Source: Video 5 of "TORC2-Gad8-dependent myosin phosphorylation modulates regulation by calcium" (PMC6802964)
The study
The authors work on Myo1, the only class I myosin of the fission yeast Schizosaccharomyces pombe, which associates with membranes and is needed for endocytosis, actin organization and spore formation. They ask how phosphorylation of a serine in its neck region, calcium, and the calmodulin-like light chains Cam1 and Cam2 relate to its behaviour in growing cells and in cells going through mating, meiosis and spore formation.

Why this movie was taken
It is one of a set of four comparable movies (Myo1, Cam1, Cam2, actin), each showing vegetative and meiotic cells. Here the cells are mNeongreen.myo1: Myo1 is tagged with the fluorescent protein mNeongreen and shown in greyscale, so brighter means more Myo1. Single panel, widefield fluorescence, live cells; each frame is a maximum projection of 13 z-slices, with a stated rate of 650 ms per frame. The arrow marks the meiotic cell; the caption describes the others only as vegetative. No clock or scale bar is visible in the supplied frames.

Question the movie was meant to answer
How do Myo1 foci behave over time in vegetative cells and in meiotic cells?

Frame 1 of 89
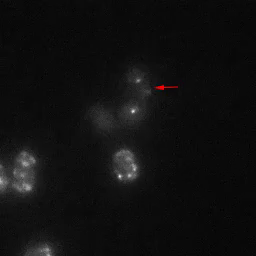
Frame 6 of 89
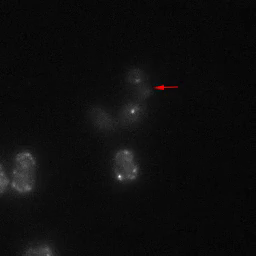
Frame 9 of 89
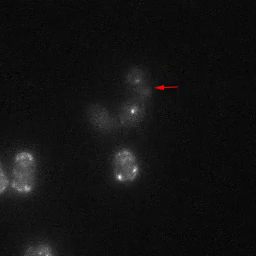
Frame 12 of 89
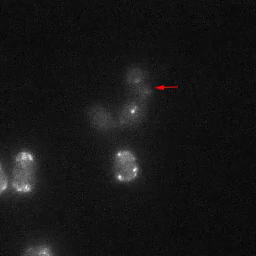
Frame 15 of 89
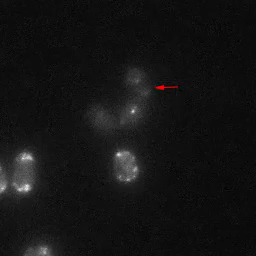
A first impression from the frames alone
Meiotic Myo1 foci are few, nearly immobile and last about twice as long as vegetative patches, but still turn over. Frames: the near lobe's first focus is present from frame 1 to about 33, its partner from about 15 to 60, the far lobe's focus from about 33 to 66-69, and the dim body's focus from about 60 to the end. These are about 11-15 stacks, or at least 10 for the dim body. The oval cell's traceable side patches (about 36-54 and 69-81) last about 5-6. Established: vegetative Myo1 patches are short-lived endocytic sites. Inference: in sporulating cells Myo1 release, or the whole patch cycle, is slower. The sample is one meiotic cell, and display scaling varies between stacks.

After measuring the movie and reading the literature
Myosin-1 spots last longer in sporulating yeast
In the two lobes of one sporulating fission yeast cell, most Myo1 spots stay in place and change more slowly than in two growing cells yet still come and go; the source paper already reports longer-lived meiotic spots, giving a longer duration than this film shows.

Fission yeast making spores keep Myo1 at a few cortical spots. The first reader said these spots are few, hardly move, last about twice as long as in growing cells, and still turn over. This is partly confirmed, in one meiotic and two vegetative cells.

The contrary result comes first. Half-maximum lifetimes at fixed sites did not differ, 7 stacks (n=5) against 6 (n=15), p=0.76. Neighbouring vegetative patches merge in that measure, but it remains a null. The middle compartment of the meiotic cell is not slow either.

The 89 frames hold 30 distinct, separately rescaled stacks. Of eight foci tracked in the arrowed cell, five are complete: 16, 15, 14, 8 and 5 stacks. Three of five outlast the longest complete vegetative track, 13 stacks. Two that the reader did not list are short. Three more are censored at 12, 10 and 6. The dim body's focus, at least 11, is left out because nothing shows that body is meiotic. Main foci move under 0.3 px per stack.

Autocorrelation needs no tracking. Its half-decay is 3.4 and 4.0 stacks in the two lobes, 1.9 and 1.4 in the two vegetative cells; simulated events put that at about 11-14 against 4-5 stacks. Five of seven sites in the arrowed cell are slow and two lie in the vegetative range. Slowing also appears in four of four spores for Cam1, four of four for Cam2, and one meiotic actin cell. Vegetative Cam2 and actin patches also move, so Cam1 is the cleanest comparison.

Seen: slower change in both lobes, with turnover. Inferred: a slowed patch cycle. Untested: the cause, whether release alone is slow, and whether these foci are endocytic or belong to spore membranes.

The source paper already reports longer-lived, fixed Myo1 foci in meiotic and sporulating cells, citing this movie, with neck-serine and Cam2 mutants. Fig. 8D shows it for actin and Fig. 8E shows low uptake. I found no lifetime table in the deposited supplement.

One mismatch remains. The text says more than one minute; all five complete foci last 16 stacks or fewer. At 650 ms per stack the longest is about 10 s, shorter than the paper's vegetative 13.84 s. About 2 s per stack would fit the vegetative value better and give about 30 s. That clock is my inference, and Video 8 argues against it, since 650 ms per stack roughly fits its published kymograph. This is a caution about the caption, with no new biology.

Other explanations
1. Crowding and linking errors shorten vegetative lifetimes. Partly true: track medians are too short and the half-maximum gap is absent. It does not readily explain the autocorrelation gap. As the full explanation, about 15%.
2. Display rescaling, drift, bleaching or repeated frames. Rescaling and repeats are real, but comparison is within the same stacks after normalisation and drift is under 1 px. About 3%.
3. Only release is slow, with normal assembly. Far 2 rises over 7 stacks and falls over 7; near 2 rises over 6 and falls over 9; near 3 rises faster than it ends is not seen, it rises over about 4 and falls over about 3. Three events do not single out release and cannot exclude it. About 15%.
4. Foci belong to forespore-membrane or fusion structures and are not endocytic patches. No marker; not excluded. About 15%.
5. The dim body is not meiotic. Unlabelled in the movie; its focus is left out of the meiotic counts above.
Rivals 3 and 4 can hold together with slowed turnover, so the figures do not sum to 100%.

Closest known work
PMC6802964 (opened): nearest. Same finding from the same movie, with statistics over its own samples. Differs in giving more than 1 min, against 5-16 stacks for the 5 complete foci here. Nothing biological is left as new; what remains is a caution on this movie's clock.
PMC6908435 (opened, passages): vegetative Myo1 at the base of endocytic sites; no meiosis in passages read.
PMC9303947 (opened, word search): same laboratory's calmodulin work; only reference-list hits for meiosis and sporulation.
PMC6977972 (abstract in search only): about 20 s overall lifetimes of actin-patch proteins.
Itadani 2007 and Toya 2001: cited by the source for Myo1 in spore formation; not opened.

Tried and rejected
Per-frame counting: rejected, 89 frames hold 30 stacks. Raw brightness: rejected, each stack is rescaled. Automatic vegetative track length as sole comparator: rejected, fragmented by crowding. Fixed-site half-maximum lifetime: no difference (7 against 6 stacks, p=0.76); kept as contrary evidence, although neighbouring vegetative patches merge in it. Converting stacks to seconds from the caption: not adopted, since 5-6 stacks would be 3-4 s against the paper's 13.84 s. Site-wise Mann-Whitney p=0.0009: not used as proof, sites are not independent and one is the dim body. Six literature searches listed no independent report of meiotic Myo1 lifetime in fission yeast.

